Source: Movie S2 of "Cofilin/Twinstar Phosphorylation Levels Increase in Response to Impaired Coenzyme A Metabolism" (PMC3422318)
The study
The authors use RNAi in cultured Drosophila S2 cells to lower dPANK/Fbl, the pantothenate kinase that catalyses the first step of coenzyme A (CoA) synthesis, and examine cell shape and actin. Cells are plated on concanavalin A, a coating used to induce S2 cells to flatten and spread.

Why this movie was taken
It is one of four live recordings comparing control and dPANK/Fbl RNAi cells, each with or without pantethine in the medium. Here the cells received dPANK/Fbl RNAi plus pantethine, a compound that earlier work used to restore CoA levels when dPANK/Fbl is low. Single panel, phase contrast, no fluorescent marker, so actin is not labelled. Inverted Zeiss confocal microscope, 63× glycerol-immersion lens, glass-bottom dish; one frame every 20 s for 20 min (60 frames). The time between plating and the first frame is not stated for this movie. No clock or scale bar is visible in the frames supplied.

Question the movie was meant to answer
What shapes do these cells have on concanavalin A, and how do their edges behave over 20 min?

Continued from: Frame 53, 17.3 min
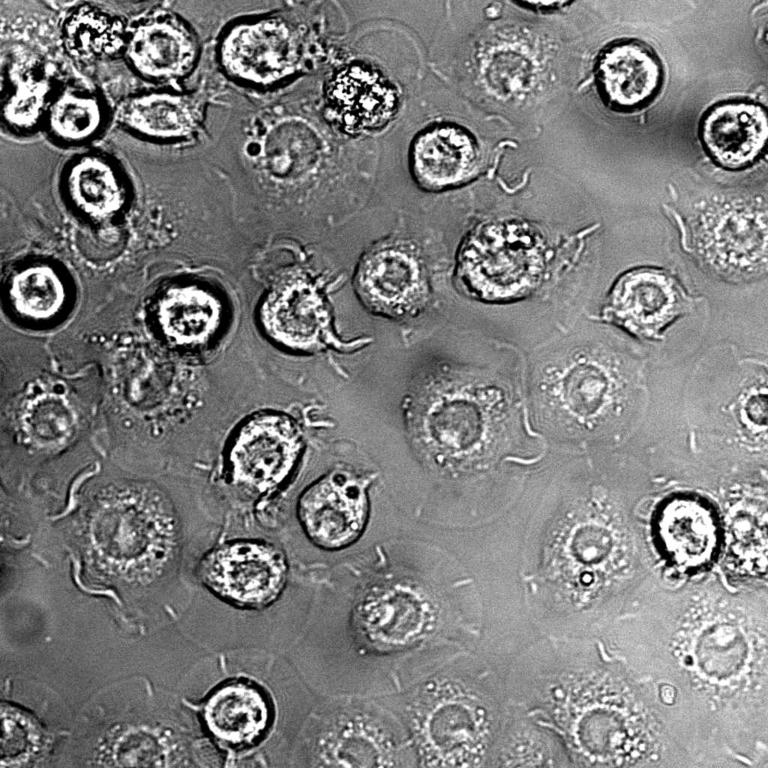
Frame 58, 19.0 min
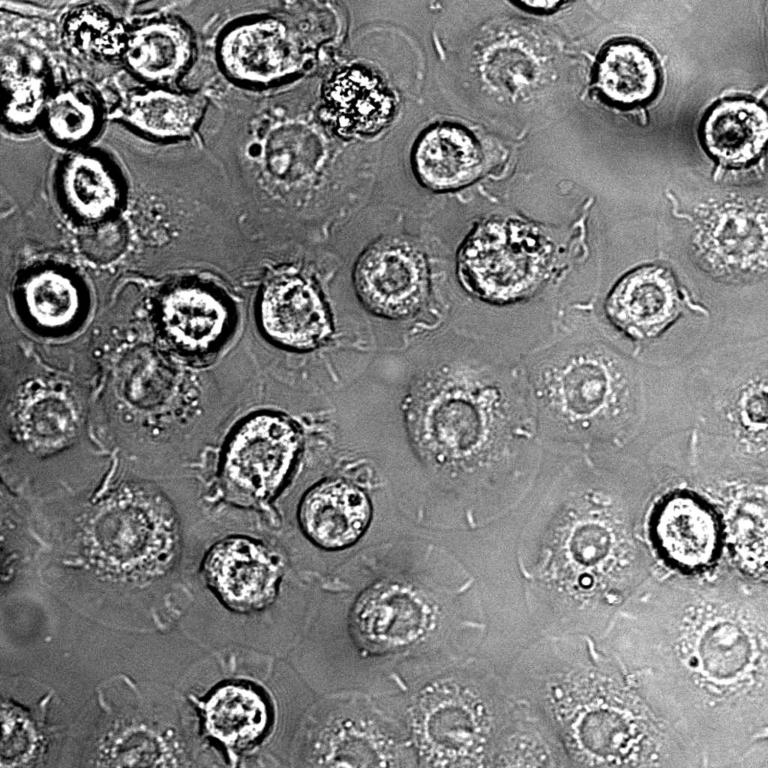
The spread cells finish another round of retraction and start to refill the gaps. The large spread cell's lower fold bends, reaches the granule ring and disperses by about 18.3 min, while a faint margin advances again outside it; its upper-flank ruffle contracts to a short, straight spike, perhaps as local actin support ended. The central cell's long, hooked fold is intact at 17.7 min, shortens by 18.0 min and leaves only a compact remnant close to the granule ring by 19.0 min, with a margin lying outside it. The edge sector thus withdraws and is replaced, while the nuclei stay put.

The thick cells diverge. The oval cell again has a pale, tapered flap beyond its body from 18.3 min, where the curved folds had been, so its lobe renews, though the cell stays domed. The tall cell resorbs its long basal process and becomes smoother-edged, whereas the domed cell beside the far-left one extends its curled flap into a long strand. The far-left domed cell drifts gradually toward that neighbour by about a third of its body width, without the jump expected of a suddenly released tether.

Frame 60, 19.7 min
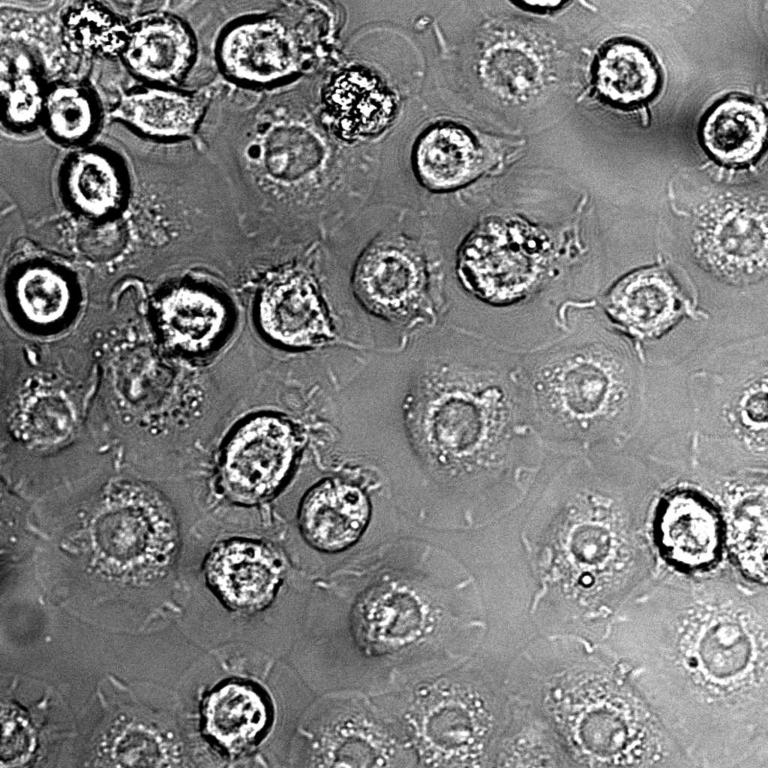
The culture ends as mixed as it began: the spread cells keep losing and regaining sectors of edge within similar overall footprints, while the thick cells pull without flattening. The large spread cell's lower margin is nearly back at its former position, and the central cell's compact remnant fades inside a restored margin. At the large cell's lower edge a small fold closes into a loop by 19.3 min but opens again by 19.7 min, so not every ring here becomes a macropinosome.

The far-left domed cell reverses direction, moving away from its neighbour mostly before 19.3 min, so its earlier drift was not sustained migration; shifting tethers are likelier. That neighbour's strand curls into a hook. The pointed granular cell rounds up, consistent with attachments yielding, whereas the small many-cornered cell lengthens a side process and the oval cell's flap narrows to a point. The small smooth cell keeps its large, dark compartments.

Pantethine-supplemented cells can therefore maintain broad lamellae with active, actin-dependent-looking edges. The cells' CoA, dPANK/Fbl and actin are not measured here, so the cause of the remaining poor spreading stays open.

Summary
Drosophila S2 cells spread on concanavalin A when surface sugars bind the coating and, in other work, Arp2/3-dependent actin assembly pushes out a lamella while actin flows inward. Here dPANK/Fbl RNAi cells given pantethine occupy two persistent states.

Spread cells keep their nuclei, granule rings and overall footprints from 0 to 19.7 min, but sectors of their edges cycle. A margin thickens into a fold, sweeps toward the granule ring in about 1 to 2 min, and a faint new margin then grows outward, usually over 1 to 3 min. One lower flank of the large spread cell does this four times, starting near 4, 8.5, 11.5 and 16.3 min; the central cell does so near 0, 8, 13 and 17 min. Some cells' margins barely move. One fold of the large cell closes against the granule ring and leaves a dark compartment by 10.3 min, and the vacuolated cell closes a loop near 2 min and a ring at 12 min, probably by macropinocytosis.

Thick cells extend and resorb spikes, tails and flaps without flattening. The far-left domed cell shifts, drifts, then reverses, probably on changing attachments under cortical tension.

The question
The movie answers the question clearly for well-spread cells and partly for the rest. By a rough count at 0 min, slightly under half the cells are flat and round with broad, thin lamellae; the others are domed, oval, teardrop-shaped or cornered, some with thin processes. Spread edges alternate between fast local retraction and slower regrowth, seen at 5.3, 10.3, 13.3 and 17.3 min, with little net change. Thick-cell edges alternate between protrusion and retraction. The companion recording of RNAi cells without pantethine shows round, smooth cells lacking lamellae from start to end, whereas a control spread cell shows the same sawtooth of slow advance and abrupt withdrawal. Lamella formation is therefore consistent with rescue by pantethine, but one field per condition, unmatched plating times and no CoA, actin or knockdown measurement keep this provisional.

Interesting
1. Thick cells have active edges, yet none flattens in 20 min. The control fields also contain thick cells, so incomplete rescue is not needed to explain them; plating age, adhesion or variable knockdown could. Longer imaging from plating, with single-cell dPANK/Fbl staining and an actin reporter, would test this.

2. Retraction returns to the same flank every 3 to 5 min or so. In other cells RhoA activity rises before retraction and Rac1 activity before protrusion (PMC8942371), and a similar alternation is possible here. I am confident of the cycle, much less of the mechanism. Labelled actin and myosin with interference reflection imaging of adhesion would separate contraction from detachment.

3. Several domed cells overlie spread neighbours, and the far-left one moves about one body width between 5.3 and 10.3 min without flattening by 19.7 min. Neighbours may block concanavalin A, but its failure to flatten afterward weakens access as the whole explanation. Confidence is low, because focus hides contacts. Sparse plating and three-dimensional membrane imaging would test access to the coating.

